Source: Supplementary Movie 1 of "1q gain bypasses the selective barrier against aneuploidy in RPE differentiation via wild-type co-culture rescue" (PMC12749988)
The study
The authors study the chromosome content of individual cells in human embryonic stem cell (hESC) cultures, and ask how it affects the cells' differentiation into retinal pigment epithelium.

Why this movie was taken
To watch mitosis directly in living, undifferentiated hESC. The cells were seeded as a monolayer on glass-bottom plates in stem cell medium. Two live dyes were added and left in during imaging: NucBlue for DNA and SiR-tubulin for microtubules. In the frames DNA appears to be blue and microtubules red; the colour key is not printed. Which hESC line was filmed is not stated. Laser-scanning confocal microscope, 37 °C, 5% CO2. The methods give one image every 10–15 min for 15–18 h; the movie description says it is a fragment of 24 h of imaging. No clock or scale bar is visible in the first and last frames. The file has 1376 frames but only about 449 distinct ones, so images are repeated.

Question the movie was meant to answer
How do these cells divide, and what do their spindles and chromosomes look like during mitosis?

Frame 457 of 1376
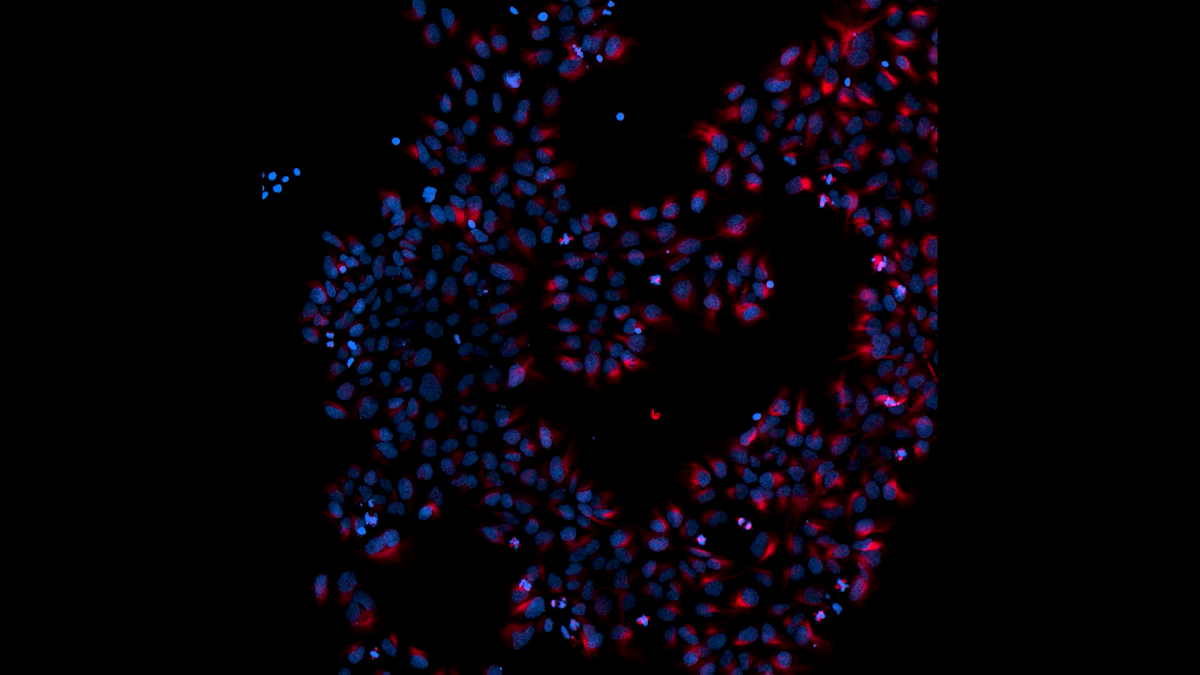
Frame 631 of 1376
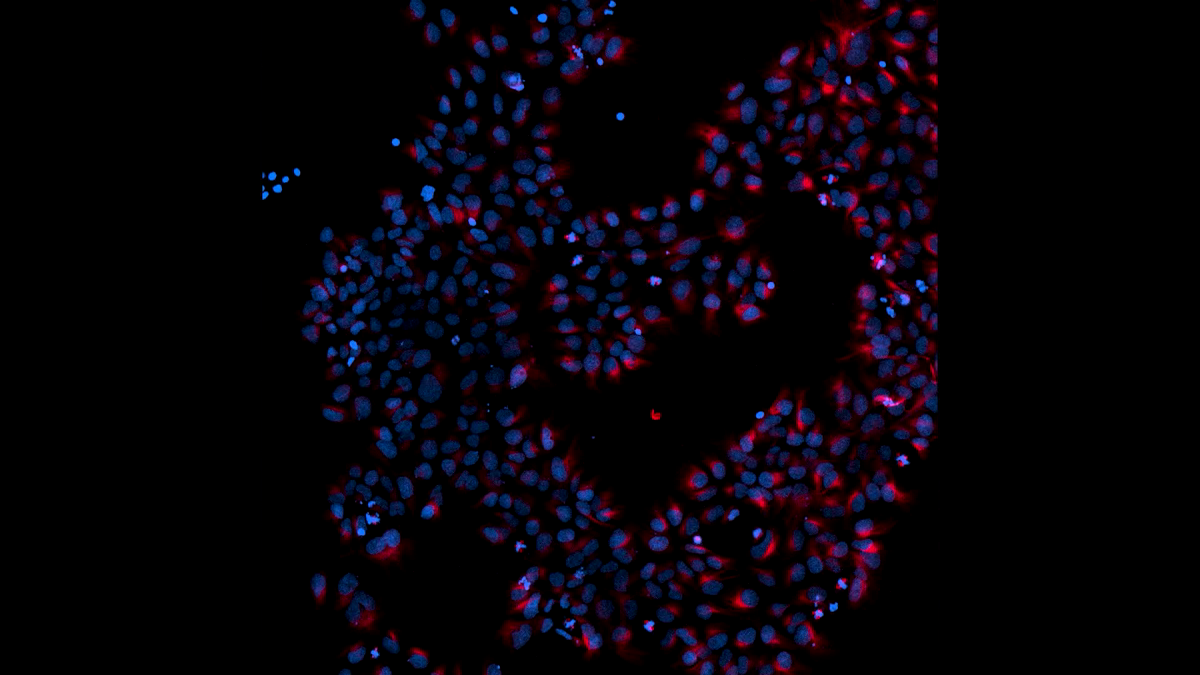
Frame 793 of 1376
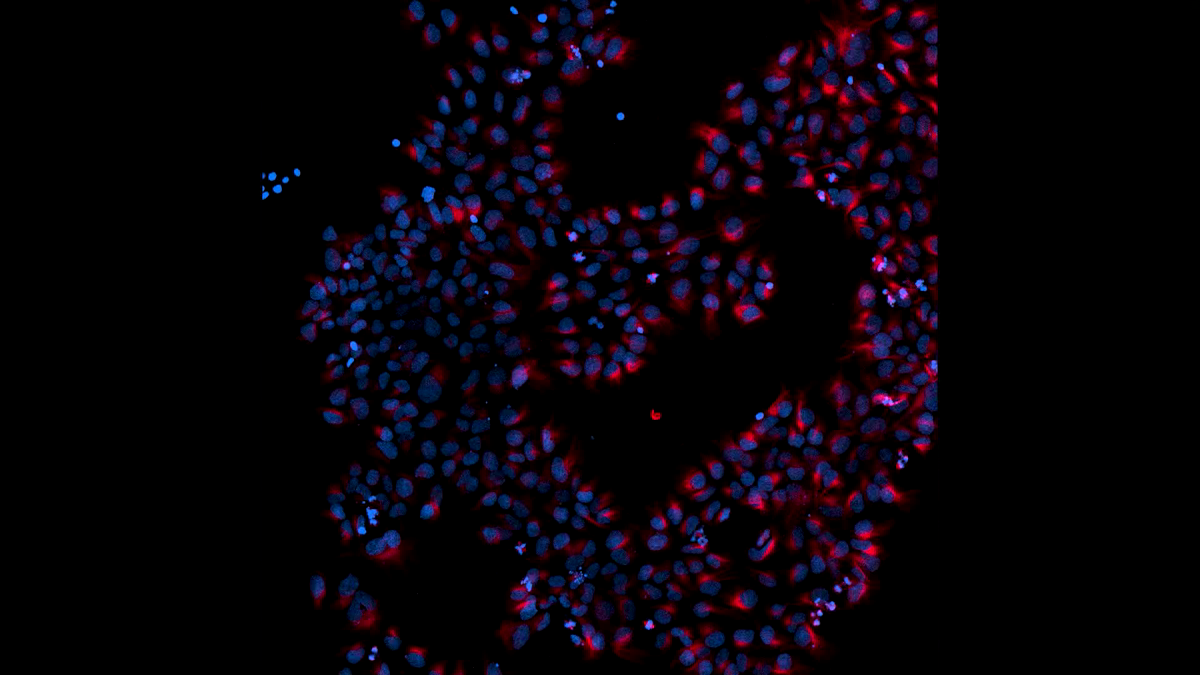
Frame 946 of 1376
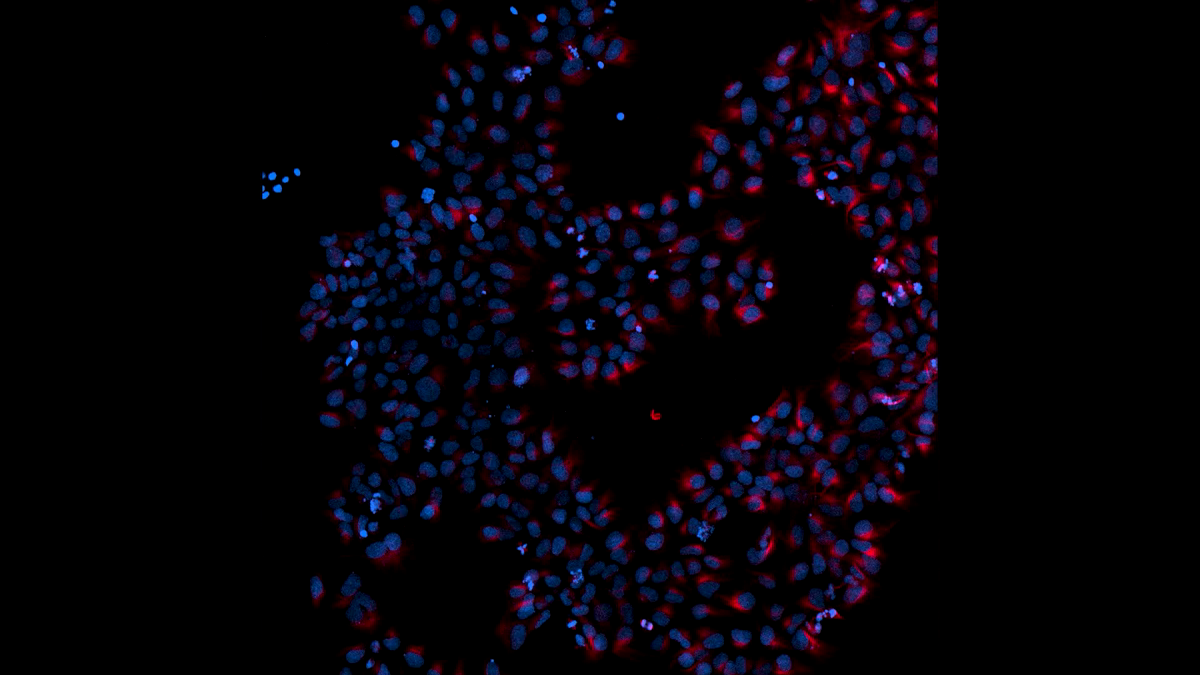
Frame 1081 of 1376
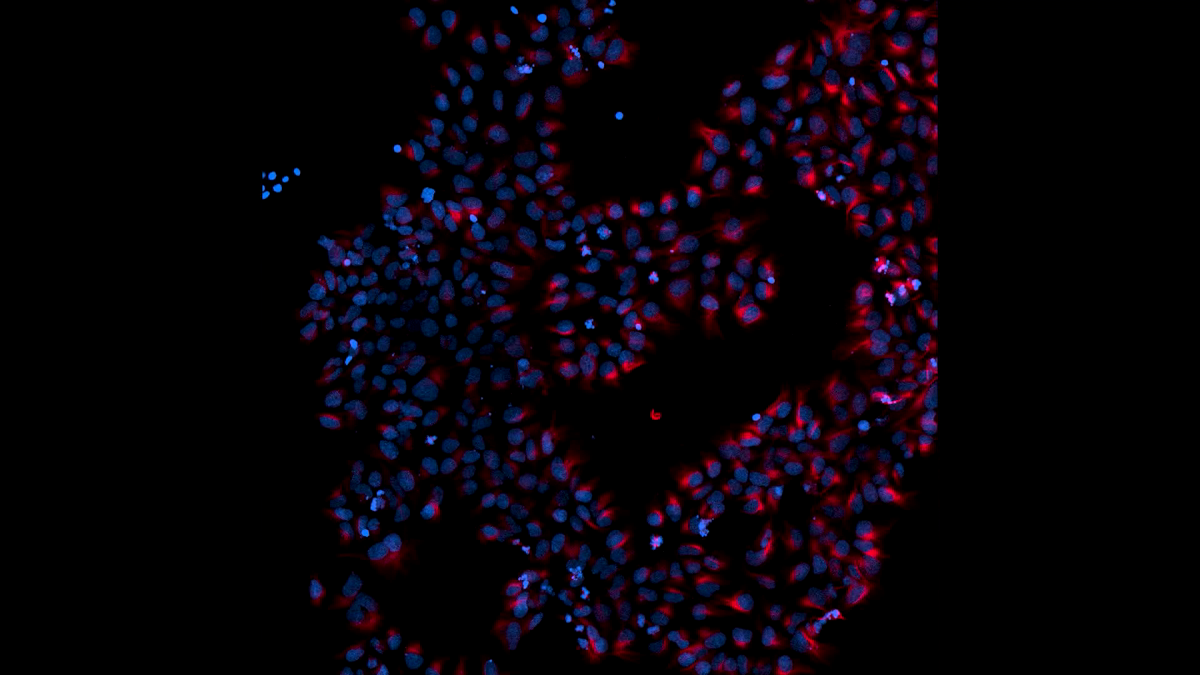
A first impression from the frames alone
Three-pole anaphase ends in two products with roughly 1:2 DNA signal. Seen: chromosomes separate in a three-armed pattern with tubulin at the poles. Two sets then rejoin, leaving one small and one large product, the larger with roughly twice the NucBlue signal. Two-way divisions nearby split almost equally. Inference: cytokinesis cuts only one of the possible planes, so one tripolar division could make a near-diploid or larger, highly rearranged daughter plus a depleted sister in a single step. Signal is partly saturated and no membrane is labelled.

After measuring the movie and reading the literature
Three-way stem-cell divisions can leave two unequal nuclei
In this one movie of human embryonic stem cells, four of five divisions on three-pole spindles formed two DNA masses instead of three, and in three of those four one mass held about 1.5 to 2.4 times the DNA signal of the other, whereas 15 two-pole divisions split almost evenly.

What could not be tested comes first: no membrane is labelled, no cell was sequenced, and there is no dye-free control. The number of furrows, the ploidy of the products and the cause of the third pole are inferred or unknown.

Both reported cells are there. At x559,y605 (frames 421-475) and x582,y247 (frames 1114-1170) a Y-shaped plate opens; one chromosome set leaves, and the other two stay joined in a V and re-form together. The DNA signal ratio is 1.65-1.82 in the first and 2.1-2.4 in the second. Fifteen two-pole anaphases measured by the same code have a median of 1.08, and none exceeds 1.29 at any threshold. Green, which never clips, agrees, so saturation does not create the difference. In the second cell the three sets are almost equal before two merge, so 1:2 is what merging predicts.

A survey found 20 anaphases, five of them three-pole. Four of five formed two masses and three of five an unequal pair. The third unequal case is x430,y438 (1.5-1.7), still in telophase at the end. Two cells speak against a rule: x904,y453 merges two smaller sets opposite a large one and comes out about equal, and x819,y618 keeps three bodies apart to at least frame 883. The detector favours clean two-way splits, so these proportions should not be carried beyond this field.

Only one unequal pair, x559, was followed to interphase. Both nuclei last to near the end, the larger as one C-shaped nucleus, but the ratio there is 1.4-1.5, less than twofold. In x582 the small product decondenses while the large one stays compact.

The interpretation is partly supported. Seen: one product takes two pole sets. Untested: a single furrow and rearranged chromosomes. The ploidy claim needs correcting. Three-pole mothers carry a signal 16% above, but overlapping, two-pole mothers (p=0.22, four cells). If they are near-diploid, an exact 1:2 split gives 1.3C and 2.7C: the large product would be hyperdiploid, not near-diploid. SiR-tubulin, a taxane-type probe, may raise the frequency.

The paper reports tripolar divisions and links them to chaotic genomes; Fig. 2f stops at three-set anaphase. No product number or DNA share was found in what was read. The nearest paper opened ties tripolar mitosis with cytokinesis failure to polyploid progeny in MCF10A; fewer nuclei than poles is known in transformed lines. What is left as new is modest: paired DNA shares, with two-pole controls, in five hESC from one field. Membrane imaging without a taxane dye, then sequencing of sisters, would decide.

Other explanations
1. The large product is binucleate or lobed. Not excluded (no membrane). In x559 it becomes one C-shaped nucleus. 25-30%.
2. Both products share one cytoplasm. In x559 the nuclei lie apart in interphase with tubulin beside each, which argues against it in that one cell. 15-20%.
3. Focus or section artefact. Against: stable over nine time points, visible 2+1 geometry, two-pole controls at most 1.29. For: x559's ratio changes from 1.8 to 1.4-1.5 in interphase, so section effects are present. 5-10% for the inequality itself.
4. Saturation. It would compress rather than create a ratio; unclipped green agrees. <5%.
5. Dye effect: SiR-tubulin is a taxane-type probe (established knowledge), and the DNA dye is imaged with short-wavelength light. No dye-free control; it could raise the frequency of three-pole spindles (about 50%).
6. Tetraploid mothers. Signal overlaps two-pole mothers; weakly against. 20%.

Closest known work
Nearest opened: PMC13325660 (keyword passages). Spontaneous tripolar mitosis in MCF10A; about 75% of progeny with a non-chaotic profile were polyploid, attributed to cytokinesis failure during or after tripolar mitosis, with live imaging and FISH. Same mechanism; differs in cell type, and no paired 1:2 DNA shares were seen in the passages read.

PMC2289843 (keyword passages): multipolar anaphases in tumour lines and HEK293 segregate unequally and near-randomly; a tetrapolar metaphase passes through tripolar ana-telophase to three nuclei, so fewer nuclei than poles was seen. Differs: transformed cells.

PMC7618924: 2 of 223 divisions in human blastocysts multipolar, three daughter nuclei, viable; authors cannot exclude one or two cells.
PMC5575028: tripolar mitosis in human embryos, three daughters, sub-diploid genomes.
PMC5511046: cytokinesis failure in ABR-depleted hESC; no tripolar 2+1 outcome in the passages seen.

From memory, not opened: work from the Gisselsson group (about 2010) on trisomies from multipolar mitosis with incomplete cytokinesis in cancer cells seems to describe the same mechanism; a lead only (not found).

Left as new: paired DNA shares with two-pole controls in undifferentiated hESC, 5 cells in one field.

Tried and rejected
- A star-shaped cell (x589,y322) stayed condensed to the end and never divided; not counted.
- Detector hits such as x758,y413; x378,y545; x474,y227 were neighbouring or dying nuclei.
- A 1:2 rule for every two-mass outcome fails: x904 is about 1:1. An early value of 2.3-2.4 for x904 compared the wrong bodies and was dropped.
- A two-mass rule fails: x819.
- Tetraploid mothers: not shown, not excluded.
- The detector needs a clean split, so totals are minimum counts and may be biased toward 2+1 outcomes. A coarse sweep of 48 of 56 other tracks found no further three-pole anaphase.
- No times are given: images repeat and neighbours are correlated, and the stated 10-15 min interval does not fit so many distinct frames.

